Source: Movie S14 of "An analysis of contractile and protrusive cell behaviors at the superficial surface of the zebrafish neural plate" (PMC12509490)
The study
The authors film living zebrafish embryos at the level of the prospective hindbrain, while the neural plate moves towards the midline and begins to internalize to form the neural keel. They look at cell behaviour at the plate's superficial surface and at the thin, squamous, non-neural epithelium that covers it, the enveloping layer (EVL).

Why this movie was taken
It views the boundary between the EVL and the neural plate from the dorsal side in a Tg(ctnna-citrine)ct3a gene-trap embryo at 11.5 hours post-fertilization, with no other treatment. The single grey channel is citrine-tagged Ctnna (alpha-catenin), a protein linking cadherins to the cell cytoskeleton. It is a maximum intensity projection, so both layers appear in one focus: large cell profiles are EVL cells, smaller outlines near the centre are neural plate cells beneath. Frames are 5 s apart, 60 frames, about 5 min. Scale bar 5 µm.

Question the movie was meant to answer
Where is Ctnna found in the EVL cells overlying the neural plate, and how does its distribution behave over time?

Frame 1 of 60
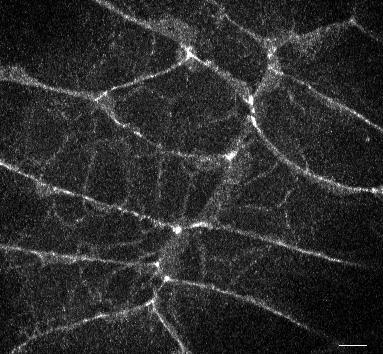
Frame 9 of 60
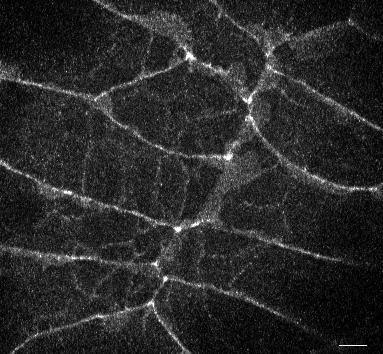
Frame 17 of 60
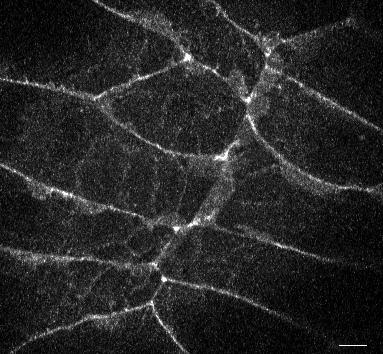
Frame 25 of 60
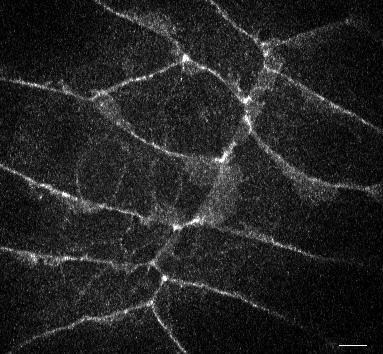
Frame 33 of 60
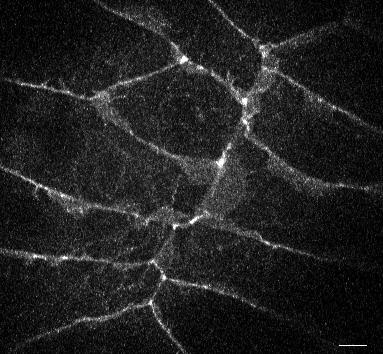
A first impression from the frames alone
Alpha-catenin fills fast protrusive sheets evenly, with no rim at the leading edge. Seen: Ctnna-citrine in the sheets is brighter than in the adjoining cell interior, is even from base to margin, and keeps about the same level while a sheet shrinks. Known: alpha-catenin is mainly studied as a junctional linker, but cadherin-free dimers can bind actin and antagonize Arp2/3, and cadherin contacts can also form along overlapping membranes. Inference: the sheets may hold either a cadherin-free, actin-bound pool that limits protrusion, or a broad, weak adhesive contact with the cell above or below. These options would make the EVL border a dynamic overlap joint rather than a simple line. Volume-filling cytosolic citrine is the plain alternative.

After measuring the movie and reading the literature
Alpha-catenin sheets may just show membrane
In the thin skin over the fish neural plate, tagged alpha-catenin fills one well-measured moving flap evenly without a bright front edge, but a plain membrane label in another movie of the study also brightens two flap-like patches without a rim, so nothing special about alpha-catenin need be going on.

The decisive test, Ctnna beside a membrane or free marker in the same sheet, does not exist in these files. What follows describes one embryo and rests mainly on one sheet.

EVL cells over the neural plate put out thin sheets under their neighbours. The first reader saw Ctnna-citrine filling them evenly, with no bright leading rim, and suggested a cadherin-free actin-bound pool or a broad adhesive contact.

The observation holds in the central sheet (58 frames): signal is flat from about 3 to 15 px inside the margin (about 72 grey levels) and twice the adjoining interior. The rim index is 0.98, and an injected 10% rim was detectable. Level is similar in expanding and shrinking frames, though slightly higher when the sheet is small (area^-0.17; raw r = -0.70). Four further windows also run 2.0-2.4 times interior, but three are 4-7% brighter near the margin than deeper, some masks were imperfect, and window C dimmed over time. 'No strong rim' is the safe wording.

The interpretation is not supported. In Movie S10 a plain membrane label gives two of two measured patches beside EVL borders that lack a rim and exceed the interior 2.5- and 3.7-fold. This roughly meets the reader's own refuting test. It is a qualitative control: a cdh2 mutant, unknown display zero, uncertain patch identity, and profiles that rise towards the base where Ctnna is flat. Lifeact sheets in S13 were rimmed in some cases and not others, with methods disagreeing on one, so rimlessness alone does not separate Ctnna from actin.

The simplest account, inferred, is that a lamella adds two apposed membranes in one optical section. Volume-filling citrine is less likely, because a thin sheet should not outshine a thicker cell body, but it is untested. Whether Ctnna there is cadherin-bound cannot be told from one channel; Cdh1 at the interface makes it plausible.

The source paper already states that Ctnna is abundant in EVL protrusions, shows filled sheets in Fig. 8C,D and proposes a cadherin-cytoskeleton link. EVL basal protrusions against neighbours (PMC2700972) and overlap lamellipodia with cadherin plaques in endothelium (PMC7815704) are known. One contrast remains: a study of younger surface epithelium found no basal alpha-catenin without apoptotic targets (PMC13522565); stage, label or sensitivity could explain it. What is left as new is a profile of one sheet, so I score it low.

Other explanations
1. Broad, weak cadherin contact along the overlap (about 20%; compatible with the above). For: Cdh1 at the interface; lamella-wide VE-cadherin plaques in endothelial JAIL; EVL basal protrusions in tight contact with neighbours; flatter profile than membrane-GFP. Against: no cadherin imaged in sheets; little concentration on shrinking (area^-0.17). Untested.
2. Cadherin-free, actin-bound alpha-catenin restraining protrusion (about 5%). For: Lifeact marks the same kind of sheet. Against: level the same in expanding and shrinking frames. Untested.
3. Volume-filling cytosolic citrine (about 15%). For: even filling. Against (inference only): a thin sheet should not outshine a thicker cell body in a maximum projection. No free-fluorophore movie exists.
4. Hidden rim from noise or blur: excluded in the central sheet for rims of 10% or more about 0.55 um wide; narrower or weaker ones are not excluded.

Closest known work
Nearest: PMC12509490 (source, opened): same sheets, Ctnna abundant in them. Left as new: only the within-sheet profile and its near-constancy in 1 sheet.
PMC2700972 (opened at passages): EVL basal protrusions in tight contact with neighbouring EVL cells; alpha-/beta-catenin and E-cadherin membrane staining reduced in MZepcam mutants. Same structure; no live catenin in protrusions.
PMC13522565 (opened at passages): zebrafish surface epithelium with dynamic basal protrusions; alpha-catenin not detected basally unless apoptotic targets are contacted. Same protein and epithelium; younger stages, different label; resting basal result differs from here.
PMC7815704 (opened at passages): endothelial lamellipodia overlapping neighbours with VE-cadherin plaques that cluster on retraction. Same overlap idea; different tissue, cadherin not catenin.
PMC10173786 (search listing only): lamellipodia-like protrusions at MDCK junctions.

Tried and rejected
Sheet/junction ratio for Ctnna against membrane-GFP: Ctnna junction lines misplaced twice; discarded, so a Ctnna/membrane comparison remains undone.
Ray profile of the Ctnna sheet gave rim index 1.12, against my reading; set aside because rays probably reached another junction (outside level 52 against about 35), not re-run.
Lifeact as rimmed control: rays gave 1.32 and 1.54 in two lobes; the distance method gave 0.99 (n=5), 1.31 (n=2) and 1.01 for the round sheet (n=19). So Lifeact is not a clean positive control; sensitivity rests on the injected rims.
Bleaching: interior fell 38 to 33 while central sheet and bright junctions held; but window C sheet fell from about 74 to 59, so level is not constant everywhere and focus or bleaching is unresolved.

